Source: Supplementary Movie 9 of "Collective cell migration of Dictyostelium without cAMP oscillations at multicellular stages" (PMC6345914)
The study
The authors starve the social amoeba Dictyostelium discoideum so that single cells gather into multicellular bodies, and image cytosolic cAMP in living cells through development, together with cell movement and other signalling and cell-type reporters.

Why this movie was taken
To follow cAMP signalling and cell differentiation at the same time in developing mounds. Cells (apparently the wild-type Ax2 strain; no mutation or drug is mentioned) carry two reporters. Left, green: Flamindo2, a cytosolic cAMP sensor that gets dimmer when cAMP rises. Right, magenta: mRFPmars driven by the ecmAO promoter, whose high expression marks prestalk cells; the red protein needs roughly 90 min to mature, so its signal lags behind expression. Both panels show the same field. Each frame is a maximum projection of a confocal Z-stack, taken at 30 s intervals for 5 h, on agar at 22 °C; the related figure gives 8–13 h after starvation. Clock in h:min:s. Scale bar 100 µm.

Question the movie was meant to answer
How does the cAMP signal behave over time in these cell groups, and how does it relate in time to where and when the prestalk reporter appears?

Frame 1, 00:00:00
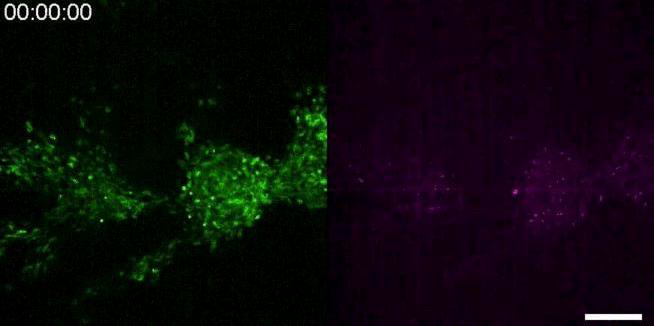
Starved Dictyostelium cells are gathering here into a multicellular body. From other work, the relay runs like this: a cell that senses extracellular cAMP through its cAR receptors activates adenylyl cyclase and secretes more cAMP, then adapts while phosphodiesterase clears the signal. Waves therefore pass outward from cell to cell, and each cell crawls toward their source. Inside the mound, cells begin to diverge into prestalk and prespore types, and prestalk cells later sort to form the tip. Flamindo2 reports the cytosolic cAMP of each cell, dimming as it rises, while ecmAO-driven mRFPmars reports prestalk commitment about 90 min late. The experiment asks whether the signalling rhythm persists, changes or stops as that fate appears.

At this point aggregation is well advanced but unfinished. A rounded mound roughly 150 µm across has formed, still joined to a neighbouring cell mass on one side, with looser, elongated streams and stragglers on the other. Flamindo2 brightness varies from cell to cell, which probably mixes sensor expression, cell overlap and cAMP level, so one frame cannot reveal a wave. The prestalk reporter is barely above background, with only scattered bright specks, perhaps early expressers or autofluorescent material. Little mature prestalk protein has accumulated, although transcription may already have begun.

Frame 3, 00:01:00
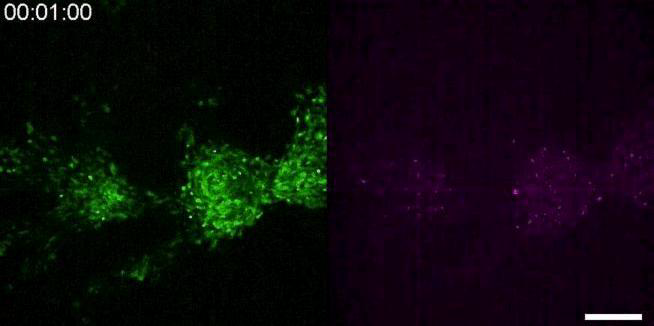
Cytosolic cAMP is changing on a one-minute scale, and different regions are out of phase, as expected if cells are relaying pulses. Flamindo2 has brightened across the left and lower parts of the mound and in the neighbouring mass near their junction, so cAMP has probably fallen there as cells adapt. It has dimmed in the mound's upper right and in many cells of the outlying streams, where cAMP has probably risen. Crawling at roughly 10 µm per minute could not rearrange so many cells in this time, and sensor synthesis is far slower, although small shifts in cell overlap may contribute. Two time points cannot yet give the wave's direction or period.

Cells in the mound now trace curved, nested arcs around an off-centre point. This suggests circular movement, perhaps guided by a rotating cAMP wave, but rotation itself is not yet shown. The prestalk reporter remains near background, so signalling is active before appreciable mature reporter has accumulated.

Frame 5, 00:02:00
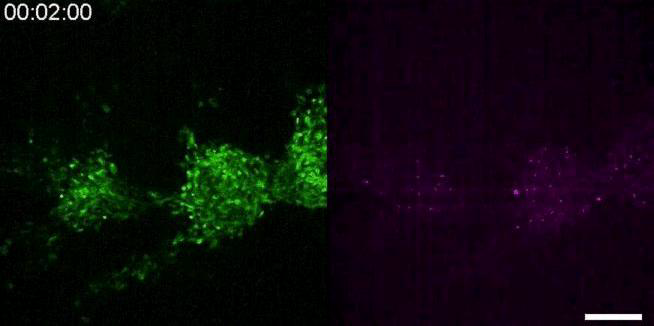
Cytosolic cAMP has largely swapped places within a minute, as expected if relayed pulses are sweeping through the group. In the mound, the left interior and lower part, where Flamindo2 was bright, have dimmed, so cells there have probably entered a new cAMP rise. The upper and right parts have brightened, suggesting that phosphodiesterases are clearing cAMP while those cells adapt. The neighbouring mass shows a similar exchange, with sensor dimming beside the junction and brightening farther up, and the looser cell group on the mound's other side also changes unevenly.

The mound's outline barely changes, so bulk cell movement cannot explain this. A reversal this quick suggests a cycle of a few minutes, but frames one minute apart cannot separate a rotating wave from one spreading outward. The curved arcs are also less distinct, leaving circular movement unconfirmed. The prestalk reporter stays near background, with only scattered specks, which is expected given its slow maturation.

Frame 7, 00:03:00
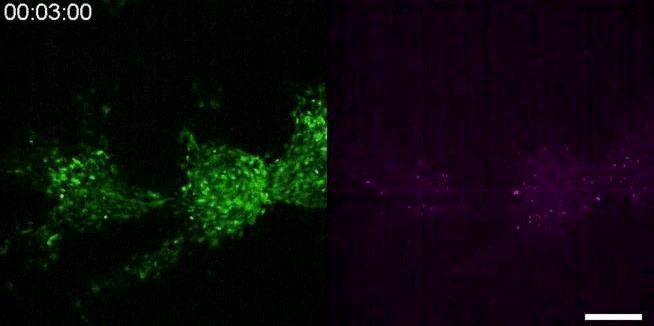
The cAMP signal in the mound now looks more like a wave travelling around it than a simple back-and-forth exchange. The low-cAMP sector, where Flamindo2 is bright, lay mainly toward the outlying cells at 00:01:00 and along the top at 00:02:00. It now fills the centre and the flank facing the neighbouring mass, while the cells it left behind have dimmed as their cAMP probably rises. This clockwise sequence favours a rotating wave with a period of roughly 3–4 minutes, but a wave crossing the mound could look similar at this sampling.

In the neighbouring mass, the bright zone has shifted away from the junction, with dimming behind it, so relay there probably also has a direction.

In the outlying group, cells facing the mound have elongated into a tapering stream with dimmer sensor. This fits cells polarising and crawling up a cAMP gradient as they relay it. The prestalk reporter remains near background.

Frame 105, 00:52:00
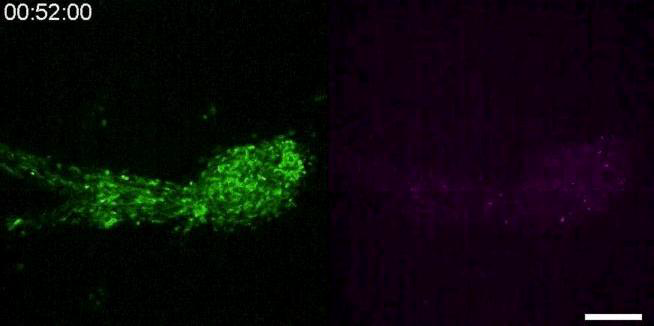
The neighbouring cell masses have fused into one mound fed by a stream, while cAMP relay continues. The mass beside the mound stayed in the field and drew in until the junction closed between about 00:26 and 00:51, leaving an elongated body roughly 200 µm long. The outlying group has become a broad, forked stream reaching its base, with many cells elongated along its length. This is what chemotaxis toward repeated cAMP waves should produce, probably with cell adhesion holding the file together.

Minute by minute, the low-cAMP sector has kept passing around the mound in the same clockwise order, roughly every 3.3 minutes. A wave crossing the mound would not keep one rotational sense, so a rotating wave now fits best. Its order is least regular while the two masses merge, as expected if two signalling centres are combining. In the outlying group, bands of changing Flamindo2 travel mostly away from the mound, against the direction in which the cells crawl.

The prestalk reporter is still a faint haze with specks. Given its roughly 90 min lag, expression may have begun unseen.

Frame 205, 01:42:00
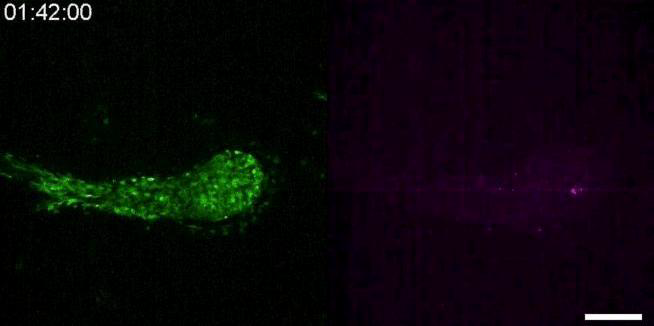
The cells have drawn together into one compact, smooth-edged mound with a tapering tail, and cAMP relay is still running strongly. The mound's far end lies roughly 75 µm closer to the stream than before, its outline is rounder and narrower, and the fork has closed into a thick file. Cells have probably tightened their adhesions and secreted a surrounding sheath, while stream cells kept crawling in; piling upward could also shrink the projected outline.

Flamindo2 brightens in the mound, then in the near stream, then farther out, so waves pass outward along the stream at roughly 80 µm per minute. Within the mound they still circle clockwise. The period has lengthened from about 3.3 to nearly 4 minutes. The swing inside the mound is smaller than at the start, so cAMP differences there may be shallower or blurred by stacked cells.

A small prestalk-reporter cluster appeared inside the rounded end at about 01:20 and has brightened steadily for 20 minutes, as expected if reporter is maturing in a few early prestalk cells. It lies near a faint scan line but is far brighter than it; autofluorescent material is not excluded. Given the lag, its expression probably began around or before the start of filming, while waves were running.

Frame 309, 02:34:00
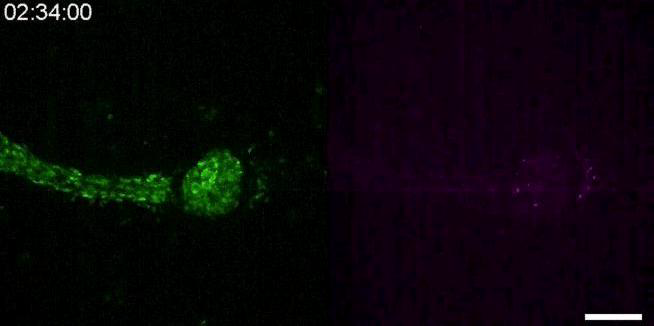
The mound has rounded up to roughly 100–130 µm across and its cAMP rhythm is turning from a rotating wave into near-unison pulses. The clockwise wave became steadily shallower and was no longer clear from about 02:20. Flamindo2 now rises and falls together over most of the mound by only a few percent, about every five minutes. Relay is therefore synchronising rather than absent, although stacked cells could hide local differences. Outward bands continue in the stream at roughly four-minute intervals.

A dark gap of about 15–20 µm has opened since about 02:26 between the mound and the stream's blunt end. The aggregate may have split, but the gap lies exactly where the stream joined, and the mound's steepening edge could optically hide cells there. Stream cells remain elongated along its length and its distal part has thickened, so new cells may be arriving from outside.

The prestalk-reporter cluster seen at 01:42 stayed bright until about 02:12 near the mound's far edge, while the mound drew back from it. It then faded, and faint specks now form an arc among stragglers just beyond that edge. Some early labelled cells may therefore have been left behind, though their continuity is uncertain. Other specks lie at the stream-facing edge; most cells remain near background.

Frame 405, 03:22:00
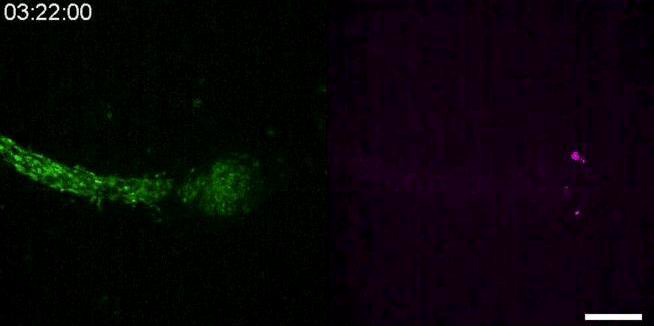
The mound's cAMP pulses have died down while prestalk cells begin to gather at one edge. Until about 03:08 the whole mound still brightened and dimmed in near unison every five minutes or so. By 03:22 no clear rhythm remains there, whereas the stream still passes bands outward about every four minutes.

The mound's dimming needs a separate reading. Flamindo2 fell patchily from one minute to the next at about 03:10, then stayed low, while the stream did not dim. An abrupt change in mound shape or height, changing how light leaves it, fits better than a lasting cAMP rise. The looser apron of cells facing the stream emerged in the same episode.

The stream's blunt end has not advanced even though its cells creep toward the gap at roughly 2 µm per minute. They must be going somewhere, so they are probably entering the mound through an optically hidden zone, and true separation is unlikely.

Compact prestalk-reporter clusters have appeared inside the mound from about 02:36. Two swept along its margin toward the far side at 5–7 µm per minute and then faded or moved out of view. A third appeared at about 03:19 at the far edge and has stayed, brightening within minutes. That is too fast for protein maturation, so already labelled cells are probably gathering or coming into view. Most cells lack detectable mature reporter.

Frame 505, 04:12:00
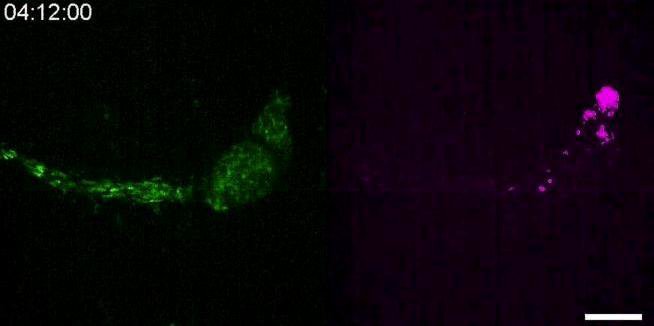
The mound has formed a tip, and prestalk cells are concentrated in it. A tapering projection about 100 µm long now extends from the far side, beyond a dark constriction, and a mature ecmAO-reporter cluster about 40 µm wide caps its end. The cluster that settled at that edge by 03:22 has stayed at the leading end, advancing roughly 2–2.5 µm per minute and growing, so it contained early prestalk cells rather than debris. Smaller labelled groups lie behind, with single cells scattered down to the mound's base. This fits scattered prestalk cells joining the tip, although the single cells move little over a few minutes.

Stream cells are still feeding the mound. Individual labelled cells appeared in the stream from about 03:35, brightened as they travelled, and moved at 4–5 µm per minute up to the gap, where they disappeared from view. The blunt end has advanced only about 40 µm since 03:22, far less than the cells travelled, so the gap is probably an optically hidden join. Some cells therefore express the prestalk reporter before reaching the mound.

The mound and tip show no clear cAMP rhythm, and the stream's outward waves have faded over this interval. Given the lag, much of the tip's expression probably began by about 02:40, when the mound was still pulsing in near unison. The tip's dim Flamindo2 could mean higher cAMP or less sensor in prestalk cells.

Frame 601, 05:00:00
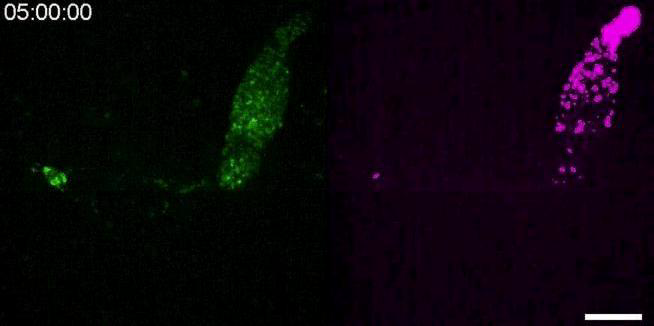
The mound has become a finger or early slug led by a prestalk tip. The body is now over 300 µm long. Its tip has advanced roughly 140 µm, about 3 µm per minute, while its rear moved only about 40 µm, so the tissue has mainly extended, perhaps by coordinated cell crawling within a sheath. The front lobe has grown as the rear lobe shrank, and cells appear to stream forward across the dark constriction, which has become faint.

Mature ecmAO reporter fills the tip for about 100 µm and marks many cells through the front two-thirds, with few at the rear. These scattered cells may be late prestalk cells still sorting forward or anterior-like cells that stay behind; they barely change relative position over a few minutes. Given the lag, much of this expression probably began by about 03:30, after the mound's last clear pulses but while the stream still carried waves.

The slug shows no clear cAMP rhythm. That order fits relay fading before prestalk protein becomes widespread, but does not show cause.

The stream has largely emptied, leaving a faint trail. Its remaining cells flowed to the rear lobe at about 5 µm per minute, so they probably joined it. A small clump stays behind; a faint spot in it brightened from about 04:33 while hardly moving, as expected if a cell there is maturing prestalk reporter outside the main body.

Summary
Starved cells gather by relaying cAMP pulses. Other work shows that each cell senses, secretes and then adapts, crawling toward the source. From the start, Flamindo2 in the mound brightened and dimmed sector by sector in a wave that circled clockwise about every 3.3 minutes, while waves ran outward along the stream. Neighbouring masses fused by 00:52, and by 01:42 cells had packed into a rounded mound with a tail, with a period near 4 minutes. Rotation then faded; by 02:34 the mound pulsed in near unison every five minutes or so. The last clear mound pulses came at about 03:08. Stream waves lasted until roughly 03:40–04:00. The mound's abrupt dimming at 03:10 was probably optical.

A small reporter cluster stood out in the mound at 01:20–02:12, others moved around its margin from 02:36, and one settled at the far edge at 03:19. It became the cap of a tip that advanced at 2–3 µm per minute. By 05:00 a finger or early slug over 300 µm long had extended. Stream cells, some already labelled, kept moving toward the mound, so the apparent gap from 02:26 was probably not a true split.

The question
Cytosolic cAMP passes from a rotating wave (00:00 to about 02:20), through near-unison pulses of a few percent (to about 03:08), to no clear rhythm in the mound, tip or slug. The paper's Supplementary Movie 4 shows the same three steps before its tip extends. A related calcium study found similar periods, about 3 minutes in early and 4.6 in late mounds, and loss of waves as the mound elongates (PMC9300675). Mature reporter becomes abundant only after the mound's pulses end, mostly in the tip. With a 90-minute lag, however, the 03:19 cells probably began expressing near 01:50, many tip cells near 02:40, and the earliest cluster around or before filming began. Expression therefore probably starts while relay is running, and accumulates as relay fades. Weak waves or steadily raised cAMP remain possible; a FRET sensor study did report waves in slugs (PMC6478855). Causation is untested.

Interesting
First, the stream kept passing waves for at least half an hour after the mound's pulses ended. Relay may be lost locally, perhaps with packing or developmental state, rather than by a clock shared by all cells. Confidence is moderate, because mound depth could hide weak pulses. Single-plane ratiometric imaging with a cAMP-insensitive reference, and mixing younger and older cells, would test this.

Second, scattered labelled cells leave kymograph tracks roughly parallel to the advancing tip. They may be carried with the tissue, like anterior-like cells, rather than rapidly sorting forward. Confidence is moderate, since tissue crosses the line obliquely. Three-dimensional tracking relative to unlabelled neighbours, with a prespore marker, would distinguish these.

Third, some cells became labelled outside the mound. Single cells brightened while travelling in the stream from about 03:35, and one spot brightened within the clump left behind after about 04:33. Prestalk expression may therefore not require being inside the mound, although expression could have begun before these cells were visible. Confidence is moderate for the stream cells and lower for the clump. Isolating stream fragments before expression, with a faster-maturing reporter, would test this.

